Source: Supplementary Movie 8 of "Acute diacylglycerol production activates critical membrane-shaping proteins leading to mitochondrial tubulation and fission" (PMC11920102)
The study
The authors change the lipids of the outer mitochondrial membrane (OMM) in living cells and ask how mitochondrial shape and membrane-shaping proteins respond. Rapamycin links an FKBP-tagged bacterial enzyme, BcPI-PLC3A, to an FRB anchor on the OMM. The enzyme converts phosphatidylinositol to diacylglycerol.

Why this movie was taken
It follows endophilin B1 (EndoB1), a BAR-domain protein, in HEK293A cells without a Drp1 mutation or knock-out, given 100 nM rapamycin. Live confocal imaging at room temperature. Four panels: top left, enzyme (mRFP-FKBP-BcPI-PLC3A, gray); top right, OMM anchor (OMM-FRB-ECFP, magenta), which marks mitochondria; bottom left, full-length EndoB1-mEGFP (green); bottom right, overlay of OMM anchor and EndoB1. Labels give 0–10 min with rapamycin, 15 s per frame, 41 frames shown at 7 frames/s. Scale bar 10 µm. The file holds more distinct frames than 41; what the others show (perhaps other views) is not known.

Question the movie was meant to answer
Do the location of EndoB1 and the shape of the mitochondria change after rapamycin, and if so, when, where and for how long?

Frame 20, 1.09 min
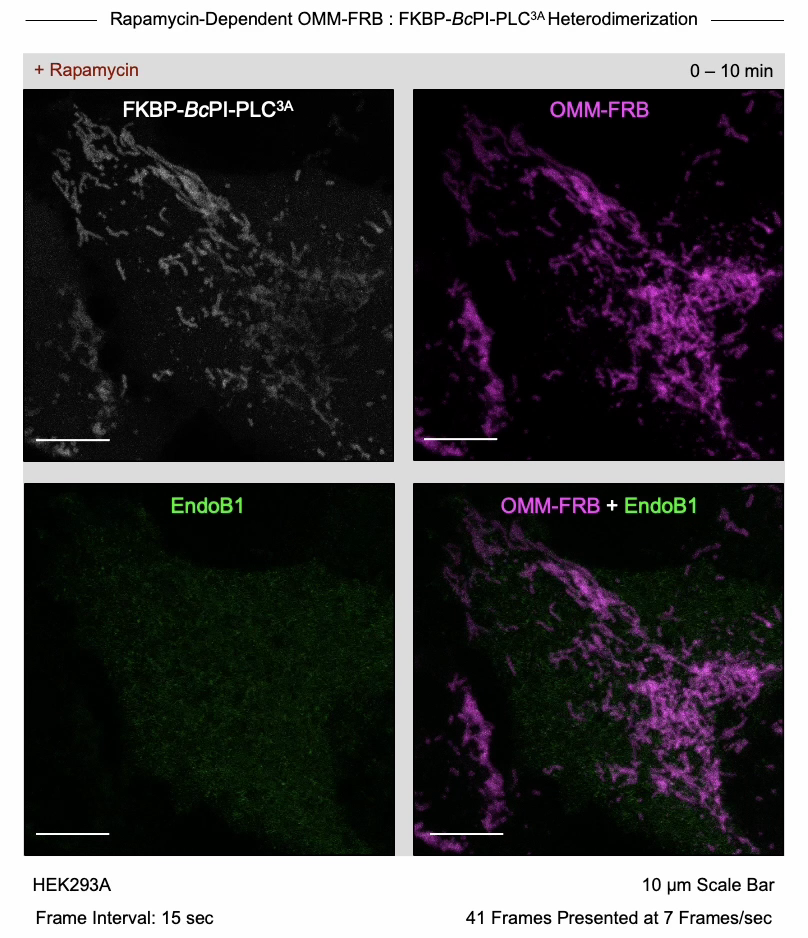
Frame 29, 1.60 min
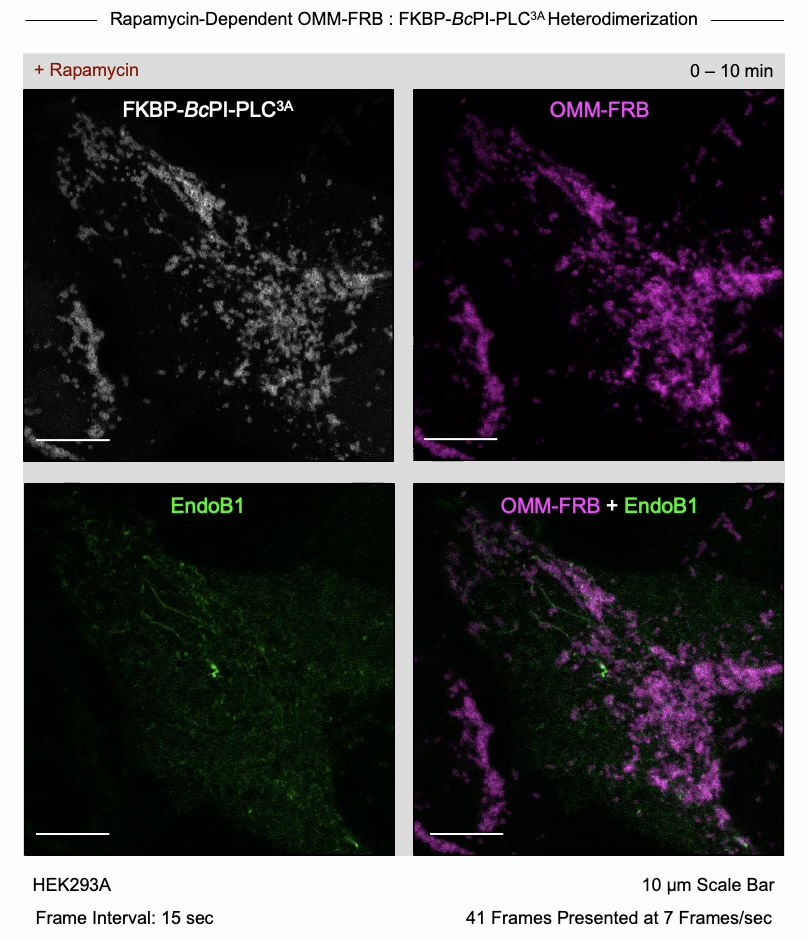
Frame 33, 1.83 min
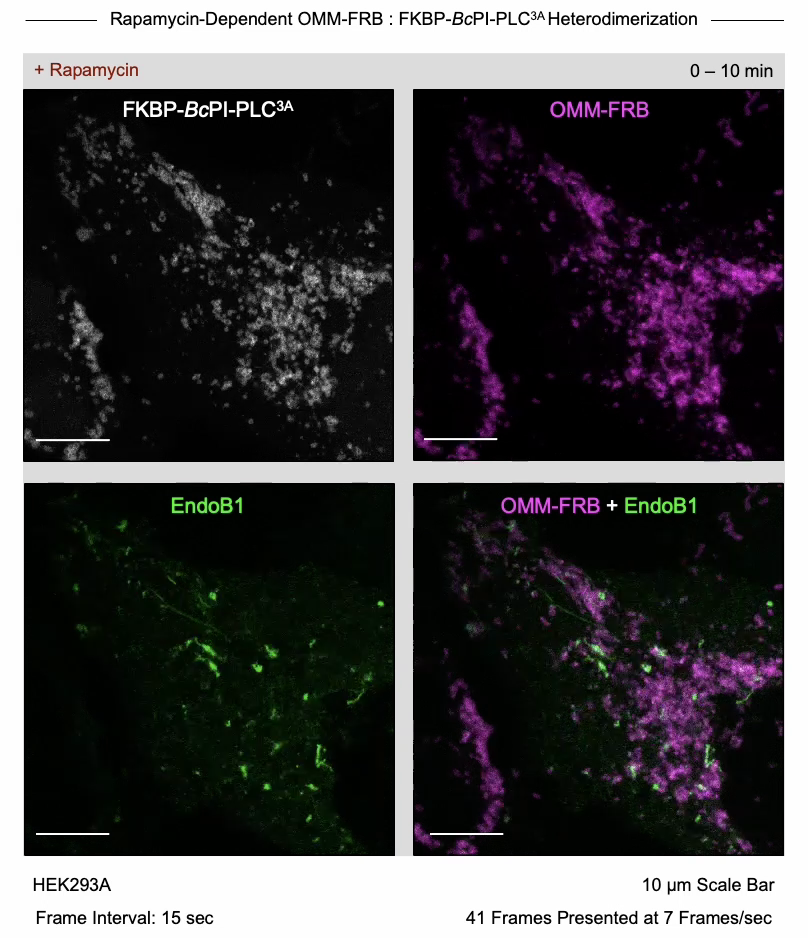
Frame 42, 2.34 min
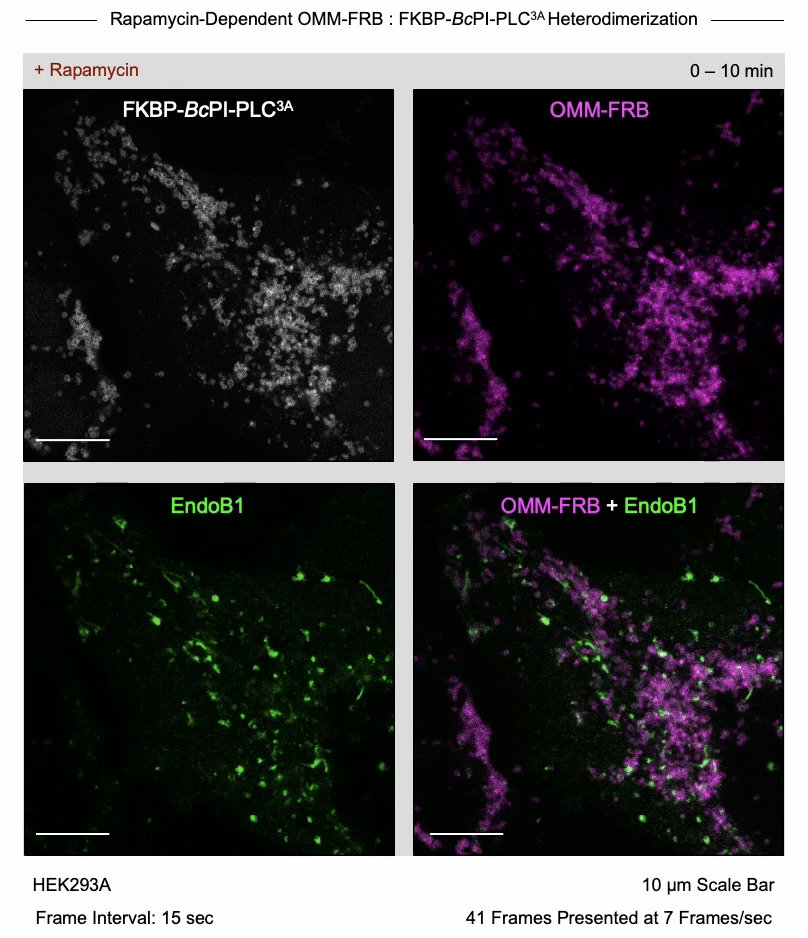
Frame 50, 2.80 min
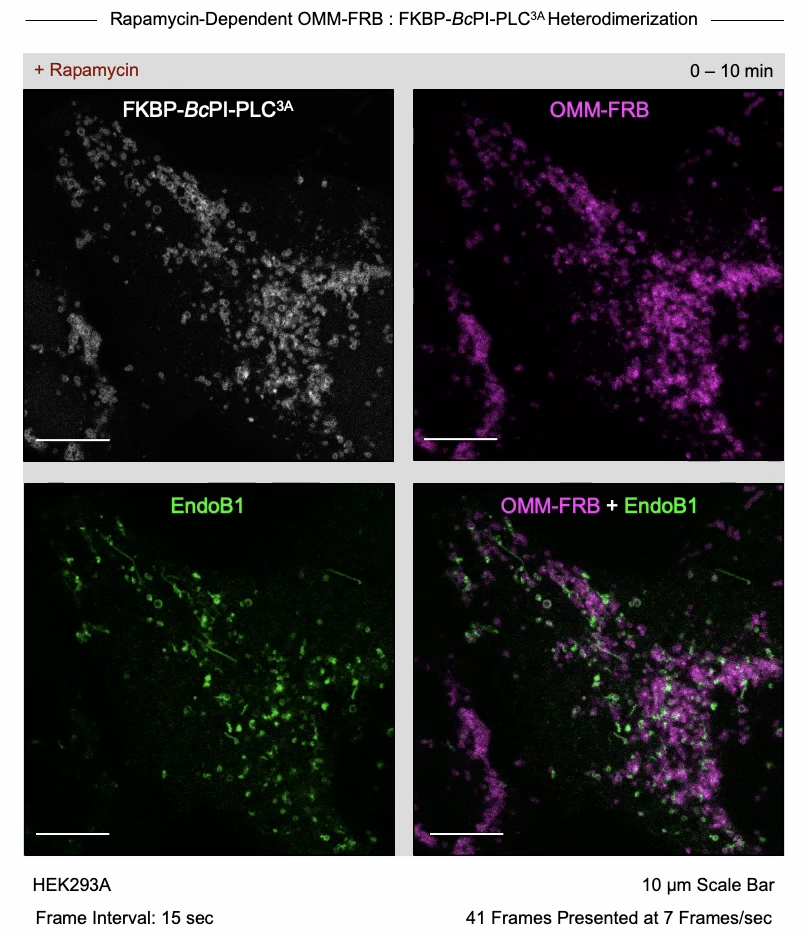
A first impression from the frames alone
EndoB1 marks long threads first, then condenses into dozens of foci within about one 15 s step, as if a threshold is crossed. Frames: at 1.60-1.71 min EndoB1 marks only a few long threads and one or two puncta, although enzyme already covers the mitochondria. By 1.83 min many bright foci and short rods exist across the cell, and the cytoplasmic haze falls. Established: BAR proteins can assemble cooperatively on curved or defect-rich membrane. Inference: smooth threads may be the first high-curvature substrate. Later they may pearl or break into beads, or a cell-wide lipid or tension threshold may trigger nucleation. Near-synchrony across distant mitochondria is hard to explain by independent slow binding.

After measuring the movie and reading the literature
Membrane-bending protein moves from cytosol onto mitochondria
In one cell, about 45 seconds after a lipid-cutting enzyme reached the mitochondria, the membrane-bending protein EndoB1 left the cytosol and built about a hundred bright spots over roughly a minute, too much protein to have come from the few threads it marked at first.

Two tests that the claim needs are missing. No movie opened shows the DAG sensor and EndoB1 together, and none varies dose. The cause of the abrupt change is therefore untested.

What is seen, in one wild-type cell, is a real transfer. While the enzyme already covers the mitochondria EndoB1 stays diffuse. At 1.5-1.75 min (corrected times) faint threads appear in the extension, with weak mitochondrial outlines and a few puncta. Then foci brighten across the cell. Haze drops from 18.2 to 10.7 by 3.0 min while the OMM signal is flat and total EndoB1 changes by about 5% across onset.

The 'single step' is half right. The steepest change is one image, 1.75 to 2.00 min, and 24-47 of 108-128 tracked foci first cross threshold together, usually in that image. But signal, haze and object number keep changing for about another minute, and compact objects hardly increase during the step itself (52 to 53). Another cell in Supp. Fig. 10 also has fewer foci at 1 min than at 2-4 min.

The visible threads are not the main source. All above-threshold signal at 1.75 min is a fifth of the gain by 2.25 min; haze loss covers that gain. New foci are not enriched near threads, a weak test. In the Drp1-K38A movie foci come first. In vitro, however, thin tubules become stubs within seconds (Fig. 7f), so short tubules missed at 15 s remain possible.

EndoB1 trails the enzyme by about 45 s here, 60 s with Drp1-K38A and 2.5 min in Drp1-KO cells; rerouted EndoB1 barely lags. The delay probably reflects the lipid change or its sensing.

I first read the foci as staggered. That is not secure: onset times depend on tracker settings and the rerouting control spreads equally. DAG spots in Movie 1 switch on within seconds and over a minute apart, but 16 of 30 saturate, 19 of 30 coincide with an OMM rise, and only 11 of 30 are free of matching jumps. It is another cell type.

Cooperative EndoB1 assembly fits the weak L227D recruitment; a cell-wide threshold is less likely but not excluded.

The paper already reports rapid translocation, transient tubules and DAG-high mitochondria. What remains is modest: a lag, a transfer lasting about a minute, and a mass budget against the threads.

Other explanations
1. EndoB1 assembly is itself cooperative. About 45% as a contributor. For: the L227D self-assembly mutant is only weakly and transiently recruited (Supp. Fig. 12b); 41% of Movie 8 foci rise in one image against 21% in Movie 13, 25-26% in Movies 6 and 7. Against: L227D still makes small puncta; slow transition in Movie 7.

2. A near-synchronous cell-wide lipid or tension threshold. About 20%. For: largest cohort 24-47 foci in one image; 25% and 50% onset unrelated to local enzyme arrival; the spread test does not exclude it. Against: haze falls over about a minute and numbers keep rising to 3.25 min; no single step in Movies 6 and 7.

3. Threads coil or break into foci. About 8% as the main route. For: Fig. 7f shows, on a DAG bilayer, thin tubules at 3.5-4 s becoming thick bright stubs by 7.5-18 s, faster than our 15 s sampling; so unseen short tubules could precede foci. Against, for the visible threads: mass budget, no enrichment (weak test), reversed order in Movie 6.

4. The extension comes first because enzyme reaches it first or it is thin and clear. About 40% for 'where first'.

5. Focus, stage or display artefact in Movie 8. Under 3%. Compression blurs some frames.

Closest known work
PMC11920102 (source, opened) is nearest: same experiment, rapid EndoB1 translocation, transient tubules, DAG-high subset, in vitro tubule-to-stub order. Left as new: numbers only, i.e. the lag, the about one-minute transfer, and the budget showing visible threads cannot supply the foci.
PMC11799418 (opened, passages): endophilin B1 structure, cardiolipin binding, liposome permeabilization and a model of scaffolds on the OMM in apoptosis; supports self-assembly, has no live timing in the passages read.
Listings only: PMC4845016 (EndoB1/B2 foci translocate to damaged mitochondria in mitophagy; different trigger), PMC5589231 (live BAX recruitment to mitochondria; different protein), PMC7948419 (endophilin recruitment and curvature in vitro), PMC4634128 (I-BAR protein phase separates along tubes).

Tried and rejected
Focus or bleaching artefact in Movie 8: rejected. Visible threads as main source: too little mass. Local enzyme arrival as sole cause of EndoB1 order: weak at 10%, absent later (overlapping tiles). My first claim that EndoB1 foci are demonstrably staggered: withdrawn, because onset depends on search radius and the control spreads as much. My first claim that all DAG spots arise on already visible mitochondria: withdrawn; in the crops of a check at least one of 5 was not clearly visible before, and overall 20-21 of 30 were. Back-tracking from 3.0-3.5 min omits foci that vanish earlier and favours late ones. OMM signal on detected threads was unstable (9.5-72) and unused. First tile correlation was NaN, redone. A check returned nothing; rerun as 35 and 36. Unopened movies: 2-5, 9-12.

